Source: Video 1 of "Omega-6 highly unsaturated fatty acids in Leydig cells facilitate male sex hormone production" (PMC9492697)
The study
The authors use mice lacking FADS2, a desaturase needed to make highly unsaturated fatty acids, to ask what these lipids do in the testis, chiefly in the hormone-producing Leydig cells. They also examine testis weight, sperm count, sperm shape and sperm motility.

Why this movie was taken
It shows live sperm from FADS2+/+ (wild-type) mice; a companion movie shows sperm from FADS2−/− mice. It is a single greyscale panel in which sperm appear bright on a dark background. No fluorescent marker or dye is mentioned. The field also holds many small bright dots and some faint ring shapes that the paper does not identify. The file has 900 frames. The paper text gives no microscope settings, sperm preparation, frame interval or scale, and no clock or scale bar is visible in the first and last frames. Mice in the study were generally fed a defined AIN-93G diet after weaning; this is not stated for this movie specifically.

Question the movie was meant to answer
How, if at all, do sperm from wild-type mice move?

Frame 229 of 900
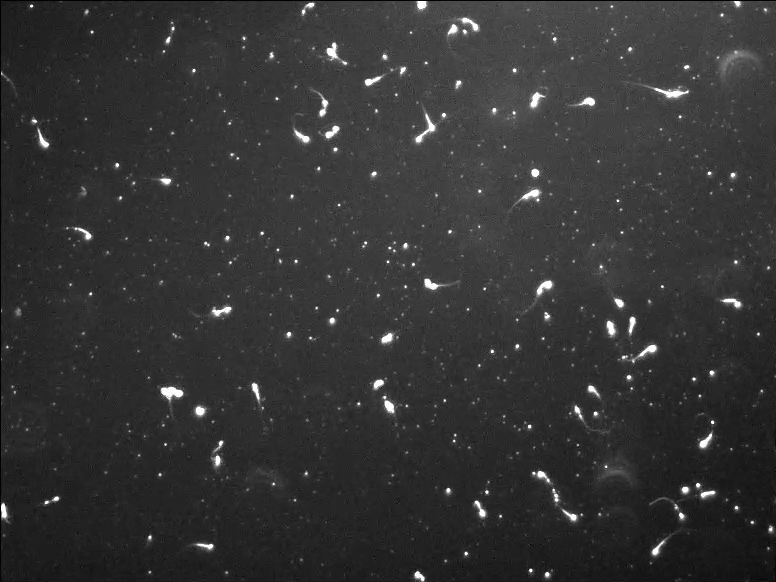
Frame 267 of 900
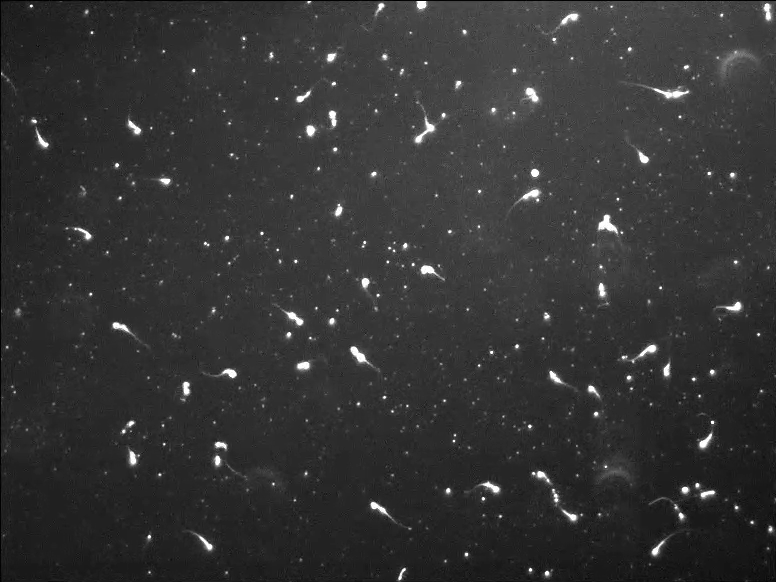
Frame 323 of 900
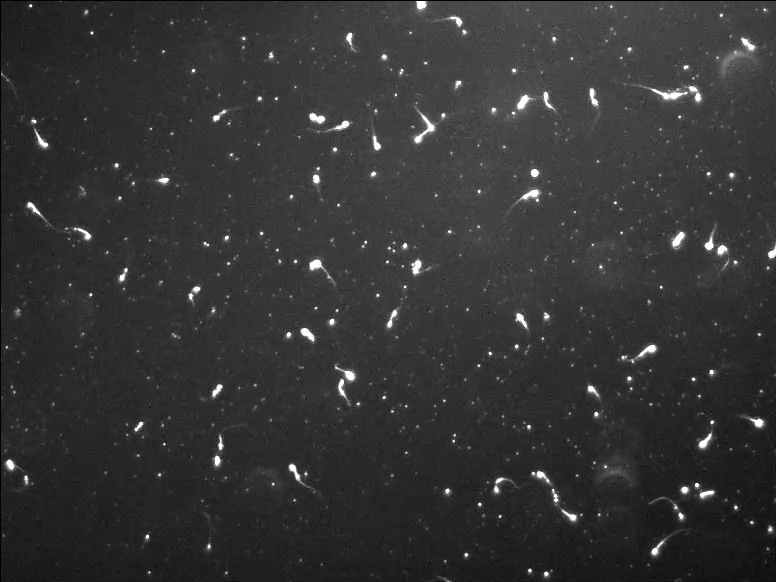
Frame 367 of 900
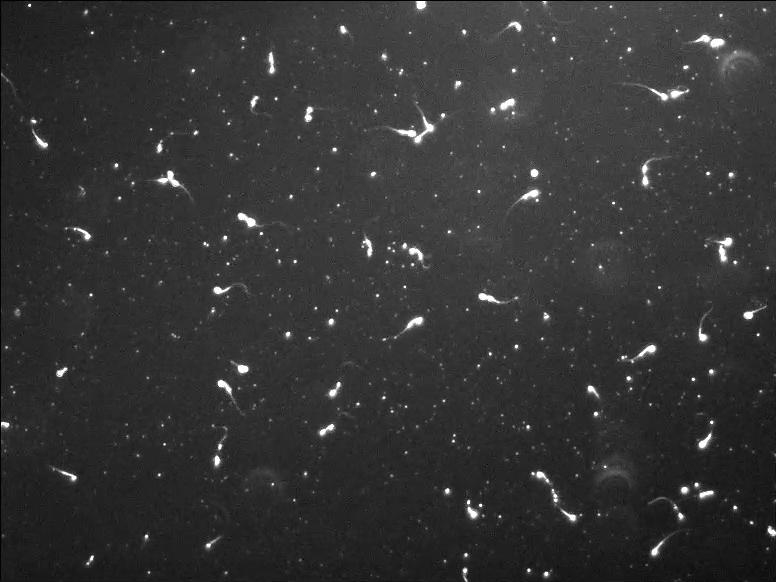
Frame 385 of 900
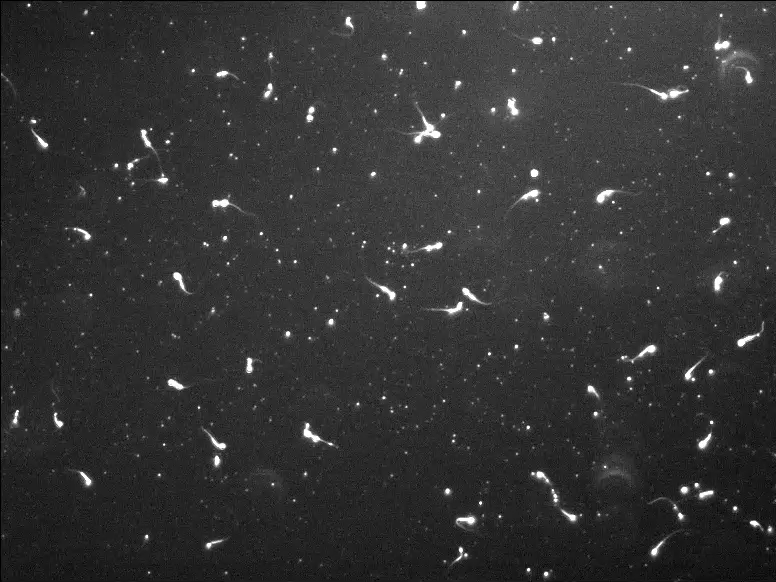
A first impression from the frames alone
One sperm seems to re-orient in place for a long time, then shift gradually to slow travel, then stall again. The frames show a bright double-bodied sperm within about one body length of the same dots in nearly every sampled view from about 180 to 437, with its axis differently oriented each time. From about 462 it creeps toward the arched cell, overlaps it near 565, moves on with larger steps, and reaches the hooking cell near 641, where it tumbles again. If this is one cell, a wild-type sperm can pass from near-zero progress to travel and back. The gradual speed-up is less like one snap release from glass and more like a loosening tether or a change in beat symmetry. Established knowledge: calcium entry through CatSper can switch mouse sperm between progressive and hyperactivated, thrashing beats. Intermittent hyperactivation here is my guess. The notes treat the pieces separately and do not join them.

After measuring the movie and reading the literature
One sperm creeps, swims off, then stalls
One normal mouse sperm, followed through every distinct frame, creeps while changing direction, lingers at some debris, swims off with its tail trailing behind, and stalls when it meets another slow sperm, a mixture of behaviours already described for single sperm.

The cause of this behaviour cannot be tested in the movie: the beat, rolling, calcium and adhesion are not resolved. What can be shown is the path of one cell.

The sperm that the first reader pieced together from stills is one cell, found in 450 of 450 distinct frames, and crops show it persisting while another swimmer passes at 437-461. From frame 637 it merges with a second slow sperm and the two cannot be told apart, but both are nearly stationary afterwards (0.37 and 0.38 px per distinct frame).

The cell is not fixed in place: it creeps about 95 px before reaching the two dots, where it stays from about 345 to 475. Net speed rises from 0.14 (241-301) to 2.92 (541-601), straightness from 0.07 to 0.72, and head path speed only about doubles. During travel the tail trails directly behind (R 0.97). The speed-up cannot be called gradual, because a step and a short ramp fit equally well.

Turning explains only part of the slow phase. At 265-327 the tail sweeps clockwise at about 21 degrees per distinct frame, roughly two turns; at 333-361 it moves slightly the other way. Over all readable runs the sweep is weaker and inconsistent, and before frame 241 tail direction was mostly fairly constant. I therefore narrowed an earlier claim of ordered turning.

My best account combines a partly one-sided beat, a stay at debris, straighter travel, and a stop on contact with another sperm. Adhesion alone is a serious rival, since constant tail direction at low speed fits drag; the free drift and full turns count against it. A purely internal switch is less likely because dwell and stall both coincide with objects, yet 2 of the 6 other flagged wild-type tracks speed up with no nearby sperm; the other 4 have contacts or jumps. In the knockout film 0 of 72 long tracks swim, against 55 of 111 in wild type with identical settings.

The source paper gives one sentence on motility and names the instrument; Supplementary Fig. 8 has no motility plot. The behaviour is in print. Babcock and colleagues saw mouse sperm circle when not rolling, spin when tethered, detach spontaneously, swim on and sometimes reattach (PMC4354980). Human and bull sperm also switch modes (PMC6736438; PMC13187331). All that remains is whether the contact at 437-447 freed this cell, which one event cannot show.

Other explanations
1. Adhesion only: a dragging tether or sticky surface throughout, freed about 440-525. For: tail direction fairly constant in much of the slow phase; debris at the site; another sperm touches it at 437-447 just before creep begins; stall at debris plus contact. Against: about 95 px of drift before the dots with no fixed pivot, and about two full turns at 265-327. About 27%. 
2. Purely intrinsic switching, such as intermittent calcium-driven hyperactivation. For: sustained head movement at low straightness; 2 other tracks speed up without a nearby sperm (debris there was not examined). Against: here the dwell and the stall both coincide with objects; no calcium readout. About 15%. 
3. Different cells occupying the site in turn. Against: gap-free track and frame-by-frame crops. About 2% before 637; a swap of the two partners after 637 is open. 
4. Imaging artefact. Drift at most 2.4 px; smear could make the double body but not the path. About 1%.

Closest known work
PMC4354980 (Babcock 2014, passages read) is nearest: in mouse sperm, non-rolling cells swim in circles, tethered cells spin, sparse rolling abruptly redirects paths, and loosely tethered cells spontaneously detach and swim with rolling, sometimes reattaching, to surfaces or other cells. Same species and sequence, with high-speed waveforms; what is left as new is only the timing of the two changes beside debris and other sperm, in one cell. 
PMC6736438 (2019, passages read): single human sperm switch between progressive, intermediate, hyperactivated-like and arrested behaviour, about 6.4 times a minute without stimulus; other species. 
PMC13187331 (2026, passages read): bull sperm switch between circling without rolling and wandering with rolling; circling cells are trapped by pillars; other species and medium. 
PMC8387022 (abstract only): rolling lets an asymmetric beat swim progressively. PMC9019019 (abstract only): hyperactivation can release pig sperm from immobilised glycans.

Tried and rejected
Continuous clockwise circling through the whole slow phase: my first draft leaned on two clear stretches; all readable runs do not support it. Lobe axis as heading: 180-degree ambiguity, possible exposure smear, and no fixed relation to the tail. Interlace combing as source of the double body: vertical and horizontal curvature match (23.2 versus 23.5). Head-yaw smear as the general source: elongated bodies of fast swimmers align mostly with travel, 905 of 2702 within 10 degrees, 13 beyond 80, so not general. Gradual versus abrupt release: not separable. Fixed pivot with one snap release: rejected for the part before the dots. Seven switching tracks as repeats: 4 of the 6 others have contacts or jumps. A looser automatic linker jumps cells near the end; not used.

